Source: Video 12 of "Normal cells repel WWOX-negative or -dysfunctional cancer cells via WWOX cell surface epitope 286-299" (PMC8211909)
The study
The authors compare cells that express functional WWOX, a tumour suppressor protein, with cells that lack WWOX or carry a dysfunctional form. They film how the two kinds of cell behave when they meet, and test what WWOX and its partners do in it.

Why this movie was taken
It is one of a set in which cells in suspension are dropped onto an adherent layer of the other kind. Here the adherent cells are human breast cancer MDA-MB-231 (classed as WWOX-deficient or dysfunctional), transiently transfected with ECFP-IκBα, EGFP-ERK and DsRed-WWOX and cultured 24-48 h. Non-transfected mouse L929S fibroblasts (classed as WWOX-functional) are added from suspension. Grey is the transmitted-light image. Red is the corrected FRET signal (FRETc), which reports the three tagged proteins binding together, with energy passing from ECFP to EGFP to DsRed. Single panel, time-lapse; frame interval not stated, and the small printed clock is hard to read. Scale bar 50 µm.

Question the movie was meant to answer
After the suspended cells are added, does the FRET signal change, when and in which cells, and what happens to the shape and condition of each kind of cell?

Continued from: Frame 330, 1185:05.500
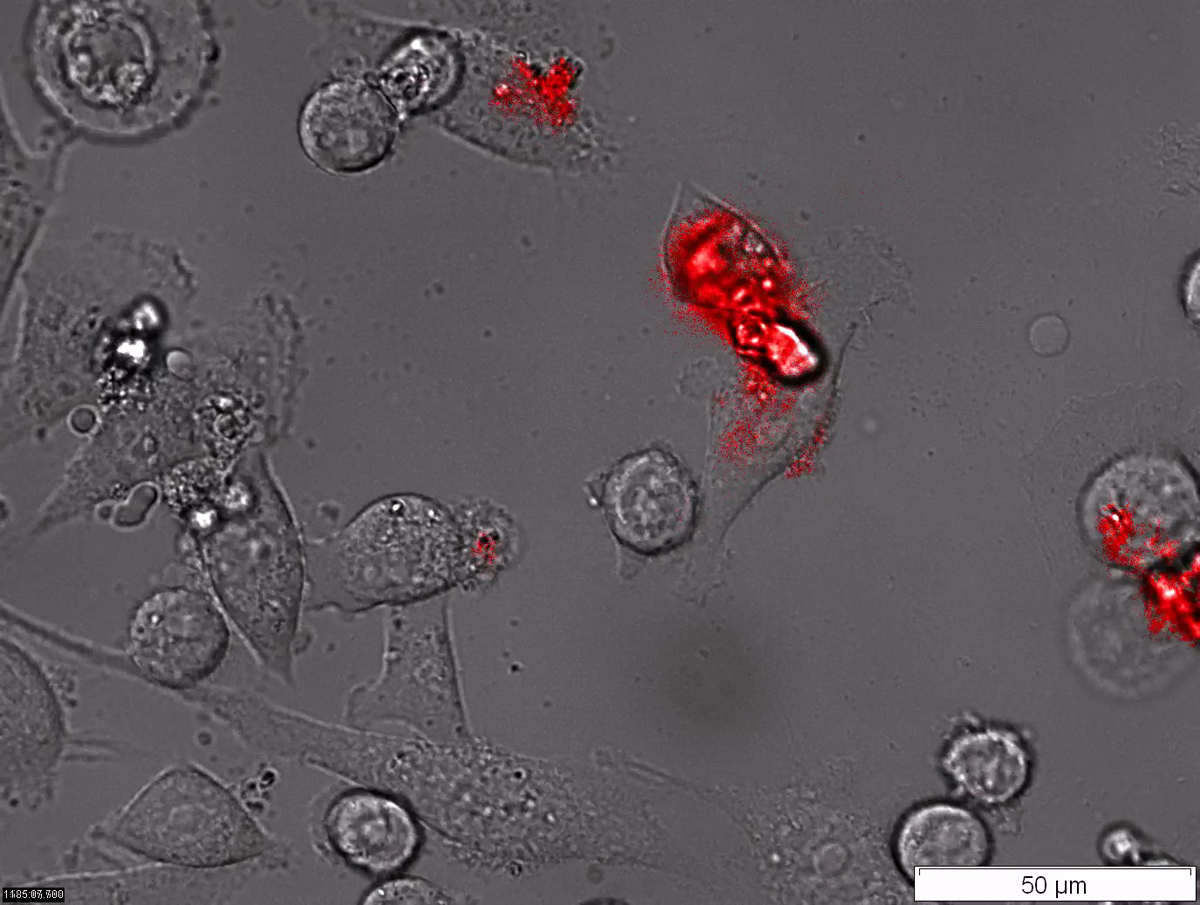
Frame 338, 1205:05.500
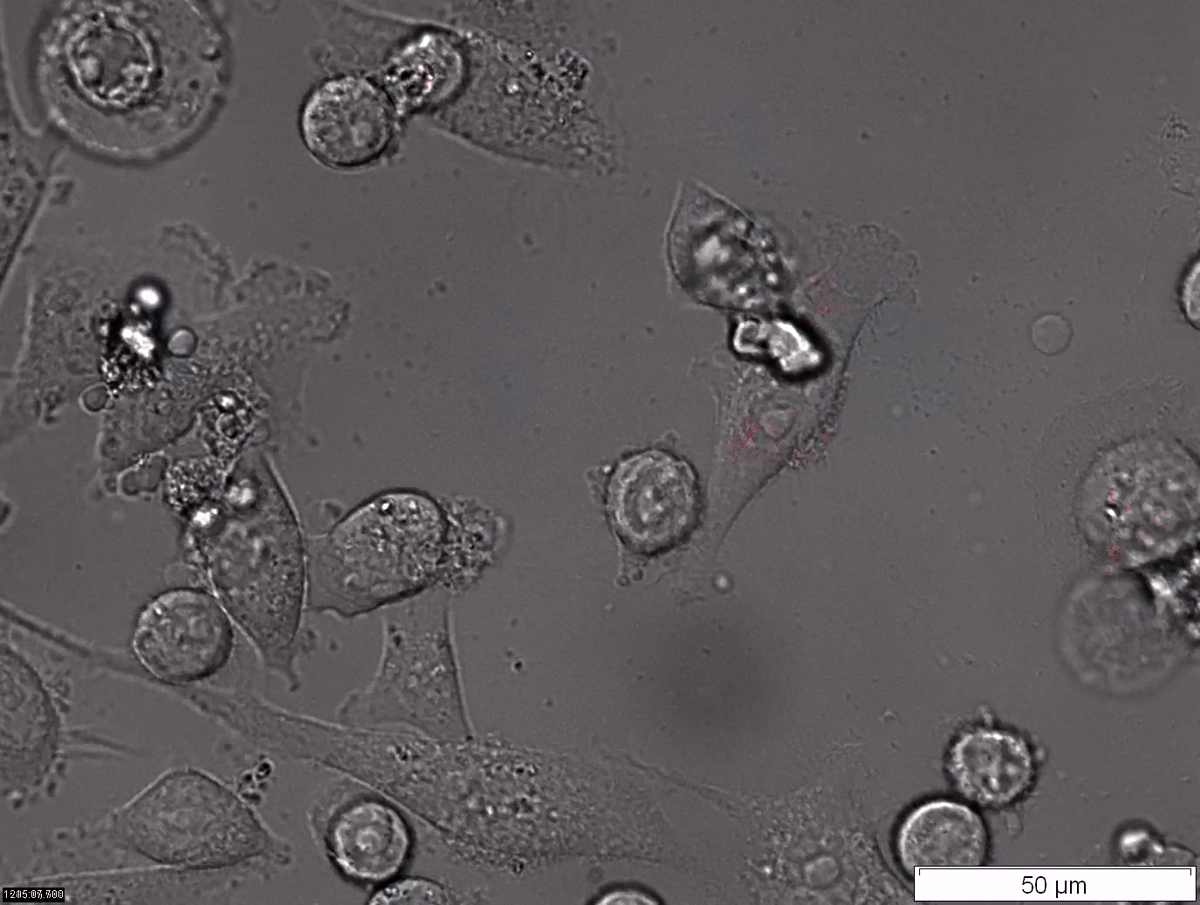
The flat, granular cell keeps advancing beside the FRETc-negative remains. Its lamella pushes steadily outward and ends in a ruffled edge, as actin-driven protrusion does. The bright lobes stay distinct beside it, so clearance is still unproven.

FRETc holds nearly steady until the last step, then disappears from the stellate area, dying body, branched cell and spindle cell together, leaving traces in the horizontal and right-edge cells. Their outlines barely change, and an earlier near-total loss reversed in one step, so detection or correction is again likelier than simultaneous disassembly. The strongest pools vanish while weaker ones leave traces, so simple dimming fits poorly; correction may be over-subtracting in bright cells.

The horizontal cell's remaining FRETc lies around an intact-looking nucleus, supporting a perinuclear pool, and its lamella persists. The dying body remains condensed and lobed, so losing signal brings no visible recovery.

The upper-left disc widens its thin rim, consistent with spreading, while the oval fibroblast stays round.

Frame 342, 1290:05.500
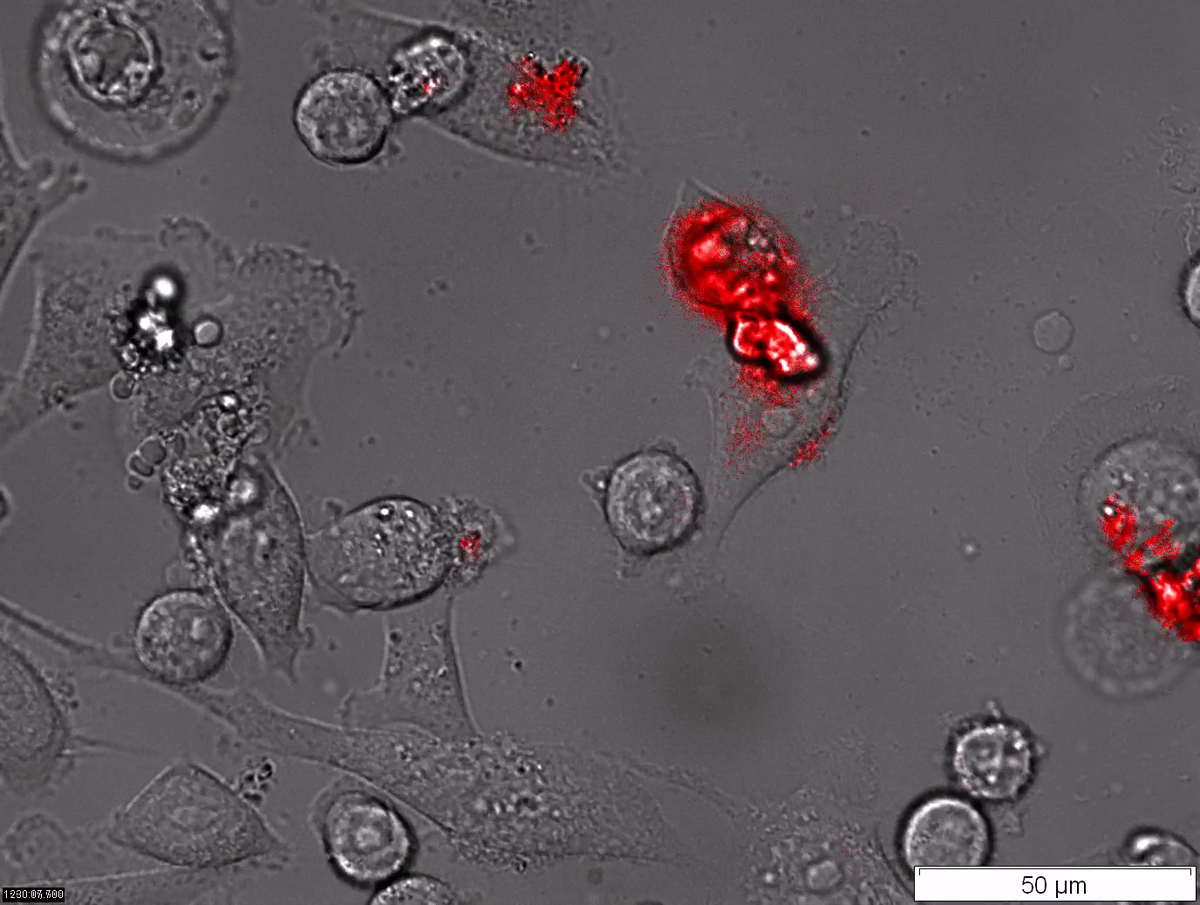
The WWOX–IκBα–ERK complex probably persisted through the apparent loss. In the very next picture, one 15-minute clock step later, FRETc returns together in the stellate area, dying body, branched, right-edge and spindle cells, and strengthens in the horizontal cell, largely at its former sites and to nearly its former extent. Separated cells would not be expected to rebuild the same pools so evenly, so a detection or correction fault is far likelier than coordinated disassembly.

The branched cell's signal covers its granule cluster, so vesicle-bound complex or autofluorescence still fits. The horizontal cell holds patches around an unlabelled, intact-looking nucleus and beneath the dying body, which favours a perinuclear pool, though spill from that body may contribute. Faint flecks on the untransfected oval fibroblast again limit specificity.

Survival and FRETc remain uncoupled: the horizontal cell stays spread, while the dying body remains condensed. The spindle cell rounds further, and the flat granular cell consolidates its ruffled lamella without visibly engulfing the bright remains. The oval fibroblast draws in its lower protrusions, so it is still not spreading.

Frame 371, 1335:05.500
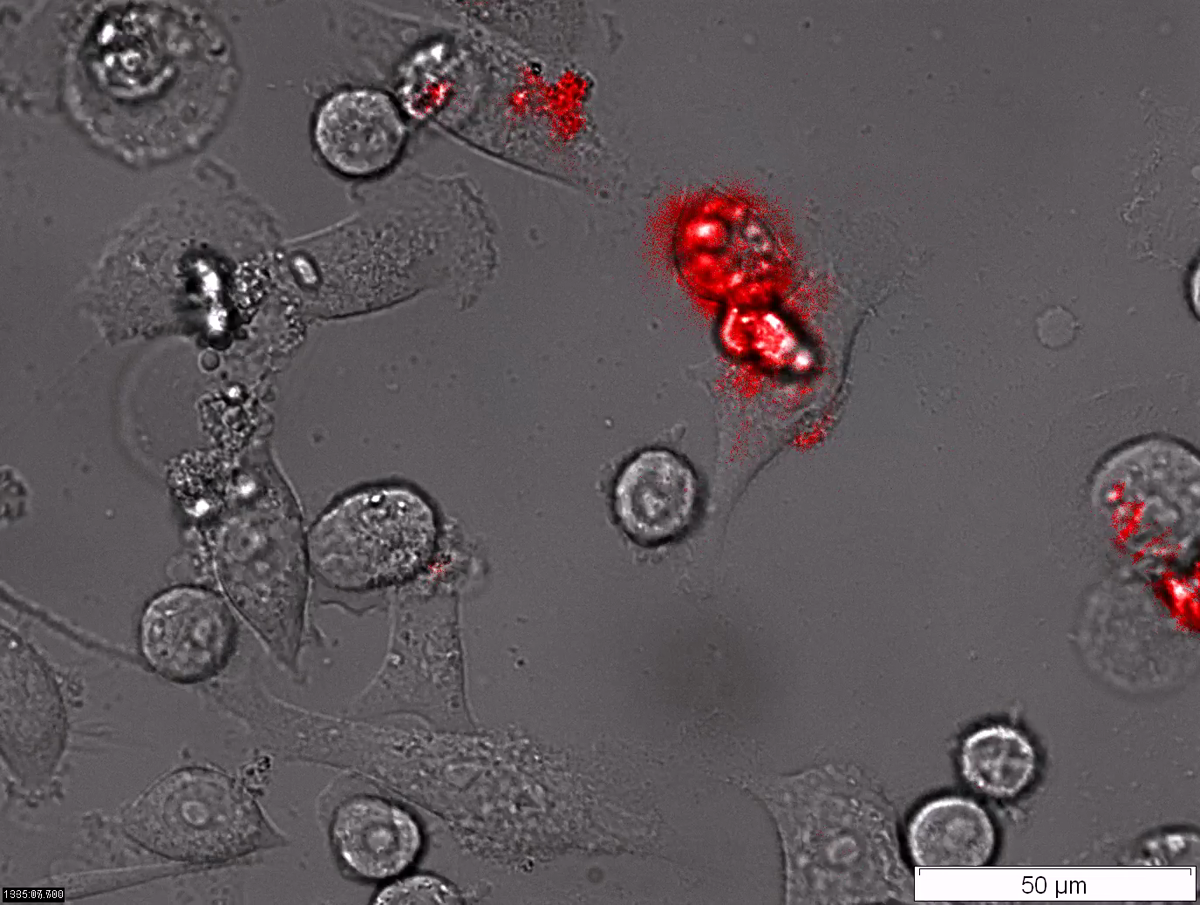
Two overlapping flat, granular cells beside the FRETc-negative remains are crawling apart, rather than one cell splitting. A notch gradually opens between their lamellae; one cell lengthens into a ruffled arm, while the other snaps in its tail in the last step and spreads as a fan, as expected when rear adhesions release under actomyosin tension. Each has its own granular body, and only a narrow waist of material joins them, so what I called one cell was probably two from the time they entered. The bright lobes draw into a compact row over the fan, so uptake is possible but unproven. The thin-walled sac that ballooned earlier from the apoptotic remains is uncovered as the cells move off, still inflated, so it is a lasting membrane remnant and not a new death.

FRETc stays strong in the stellate area and dying body, while the spindle cell's puncta shrink and the right-edge cell's upper patch thins. Late, a granular, refractile body between the branched cell and a round fibroblast brightens, so complex there and autofluorescence both remain possible. The horizontal cell stays spread; the oval fibroblast becomes smoother and rounder, still without spreading.

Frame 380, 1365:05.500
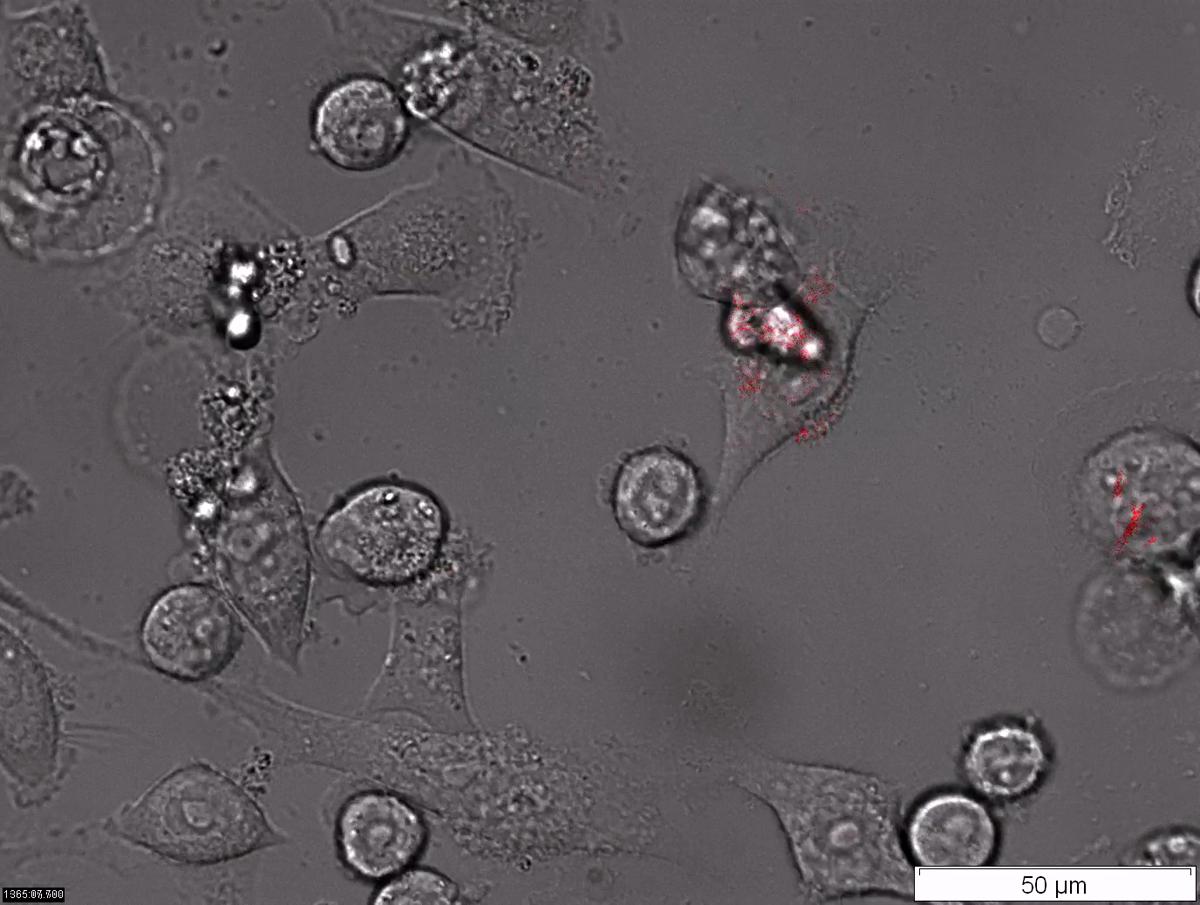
The WWOX–IκBα–ERK complex probably remained in place through a third apparent loss. FRETc stays strong for most of the interval, then in one step vanishes from the rounded stellate body, the branched cell with its adjoining granular body, and the refractile mass at the right-edge cell. Flecks remain in the horizontal cell and dying body. Because two similar losses reversed and cell outlines persist, detection or over-subtraction is likelier than disassembly. The unmasked stellate body is vacuolated and granular but still bounded, so it looks injured rather than lysed.

The two flat, granular cells keep moving by actin-driven protrusion: the ruffled front of one advances toward the stellate cell while the fan of the other narrows. The bright remains move the same way, perhaps carried by adhesion, but they sit at the surface without visible uptake.

The vacuolated disc at upper left glides steadily outward with its thin rim intact, and a granular cell comes to abut it. The spindle cell rounds further, while the oval fibroblast still does not spread.

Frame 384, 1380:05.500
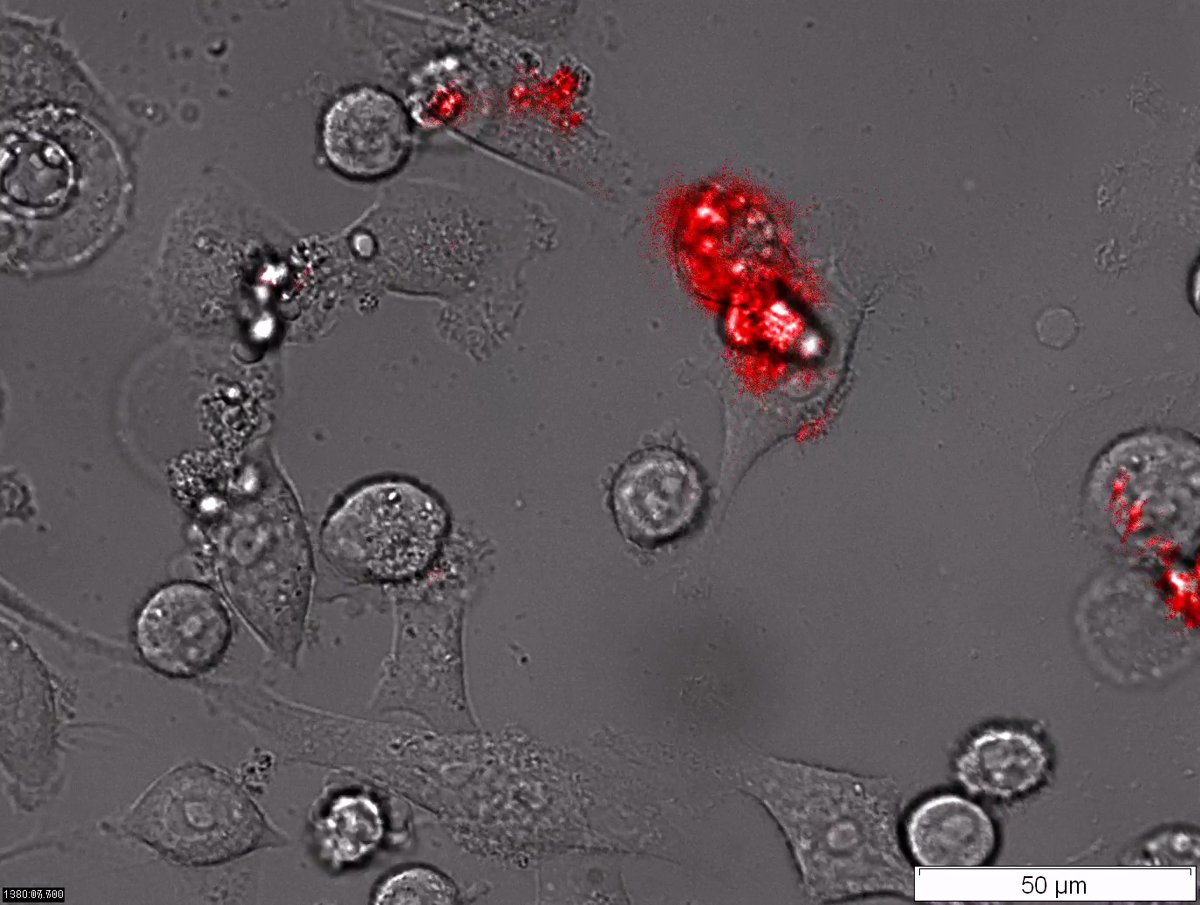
A round cell, probably an L929S fibroblast, may now be injured, although it shows no FRETc. In a single step, the one beside the long granular cancer cell near the lower edge shrinks from a smooth sphere into a compact, refractile, knobbly body with clear blebs at its side, and it separates from its round neighbour. Strong actomyosin contraction of a failing cortex would fit early apoptosis-like injury, but fibroblasts here have ruffled and recovered before, so death is not established.

The WWOX–IκBα–ERK signal returns in the same step to the rounded stellate body, branched cell, its adjoining granular body and the right-edge mass. This third return to the former sites strengthens the case for a detection or correction fault, and says little about new assembly. The stellate body remains bounded and vacuolated.

The flat granular cell pushes its ruffled front further out, so actin-driven movement continues, while the bright remains stay distinct behind it. The oval fibroblast bears short protrusions but does not spread.

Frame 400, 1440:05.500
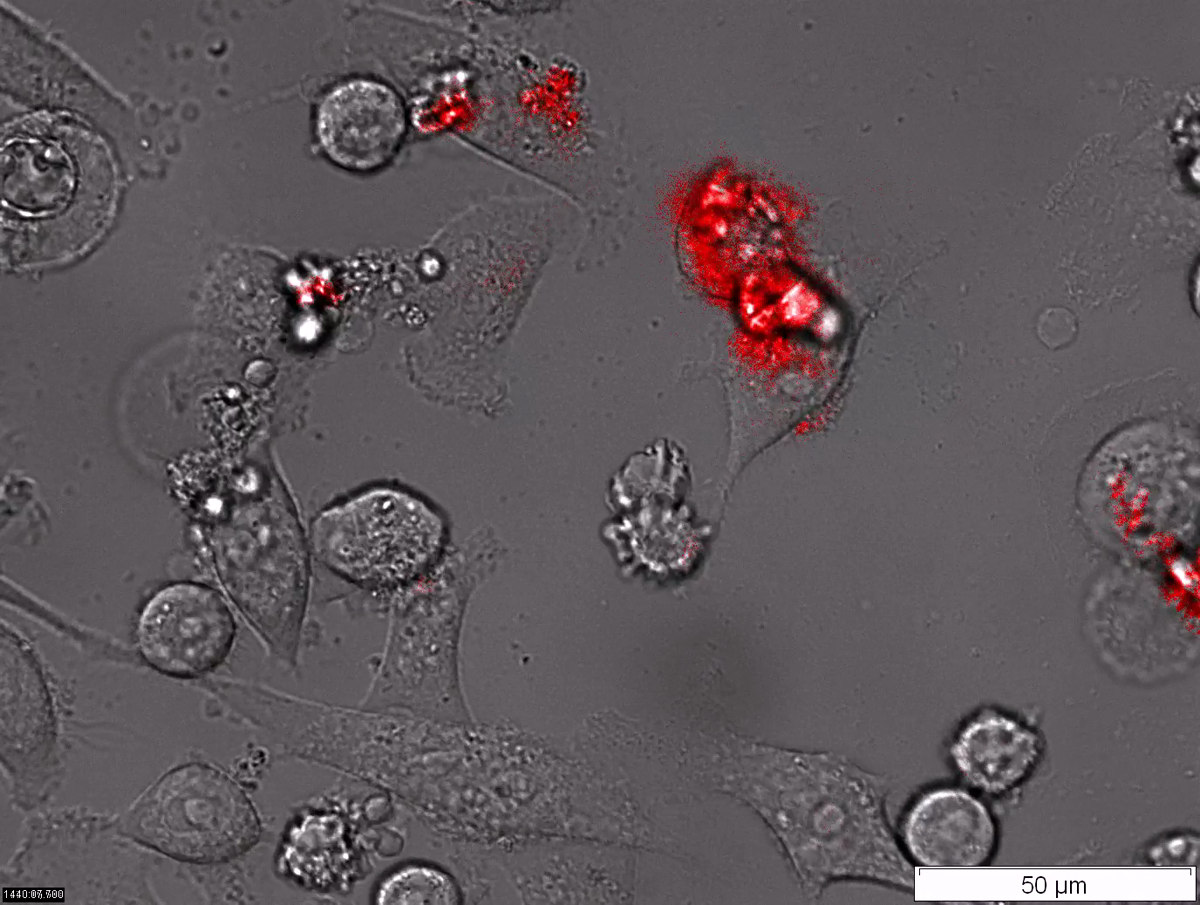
The oval fibroblast is probably dying. It stays round through most of the interval, then in the last step erupts into two knobbly lobes joined at a narrow waist, with ridges and blebs over both. Its nucleus, with bright nucleolus-like bodies, is still visible one picture earlier, and no rounded metaphase or separated daughters appear, so division is unlikely even though a waist can suggest a contractile ring. Strong actomyosin contraction tearing membrane from the cortex, as in apoptosis, fits better. It had never spread, so weak adhesion may have contributed.

Injury now looks firmer in the lower fibroblast, which enlarges early into a coarse, granular body and keeps forming clear blebs without FRETc. Two probable fibroblasts thus fail within about an hour of each other.

The flat granular cell sweeps its lamella into a crescent away from its partner, leaving a strand of granules and vesicles between the two. Sparse FRETc builds slowly over its granular centre and becomes clearer on the bright remains, which I had called negative. Low-level complex is possible, as is autofluorescence. FRETc pools elsewhere persist, including in the stellate body and dying body.

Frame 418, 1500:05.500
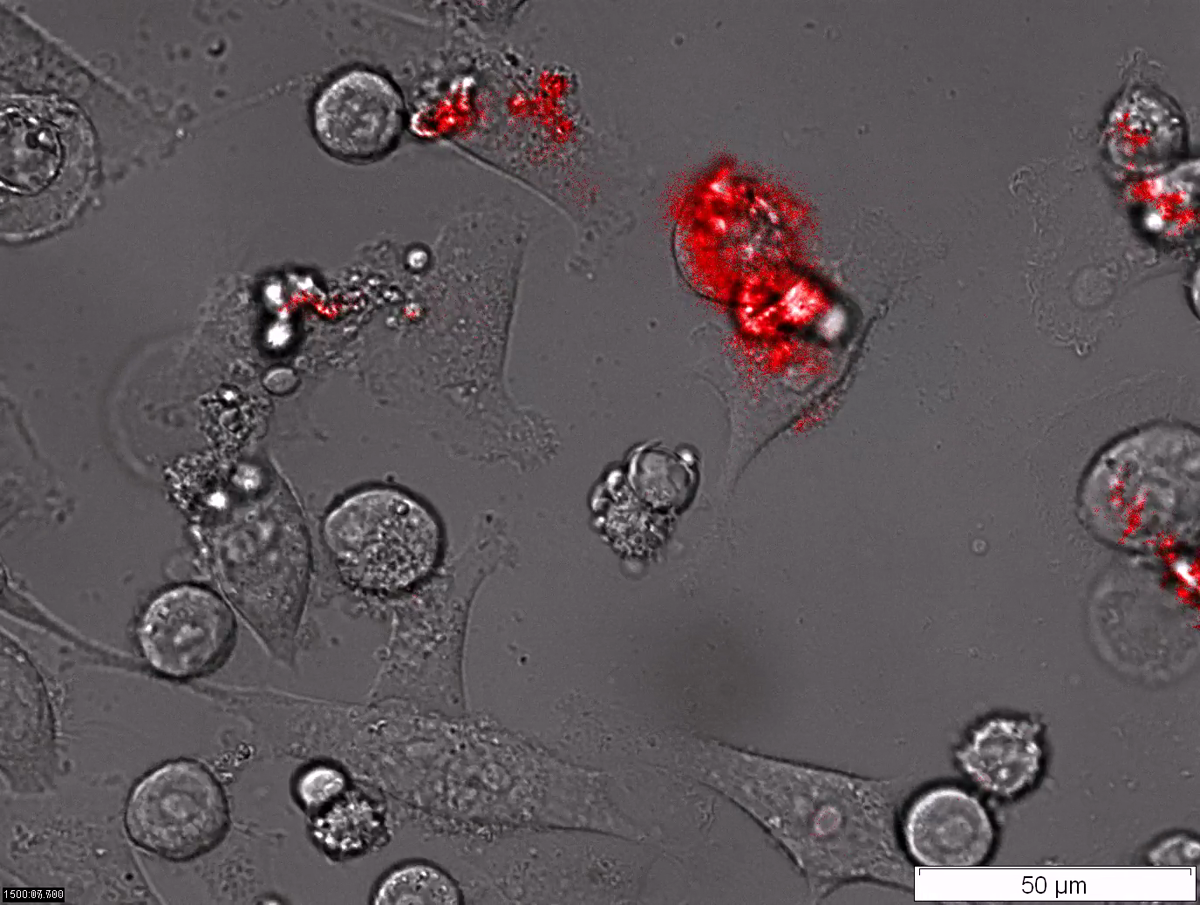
The oval fibroblast continues to break down as a dying cell. Its waist never resolves into two daughters: membrane sheets and curved blebs erupt around it, leaving a smooth lobe and a coarsely granular lobe inside one blebbed clump. The granular lobe flares with FRETc for about two pictures and then loses it. This cell carries no tags, so autofluorescence of dying material, or labelled debris stuck to it, is likelier than complex. The lower fibroblast swells a large clear bleb, then shrinks into a small granular body with a refractile lobe, as cortical contraction and apoptosis-like breakdown would produce, without FRETc. Earlier work reports that WWOX-deficient cells can cause apoptosis of WWOX-positive cells (PMC6529460); these deaths fit that, but their cause is not shown here.

The angular cell beside the lower fibroblast draws in its corners, leaving retraction fibres, and becomes a smooth disc without blebbing. Its nucleus stays visible and it gains no strong halo, so loosened adhesion is likelier than mitosis or death.

FRETc persists in the stellate area and dying body. Over the flat granular cell it fades, weakening my suggestion of complex there, while that cell still extends its lamella. At the right edge, refractile, FRETc-bearing bodies come into view behind a thin ruffling lamella; they could be transfectants or autofluorescent dying cells, not evidence of new assembly.

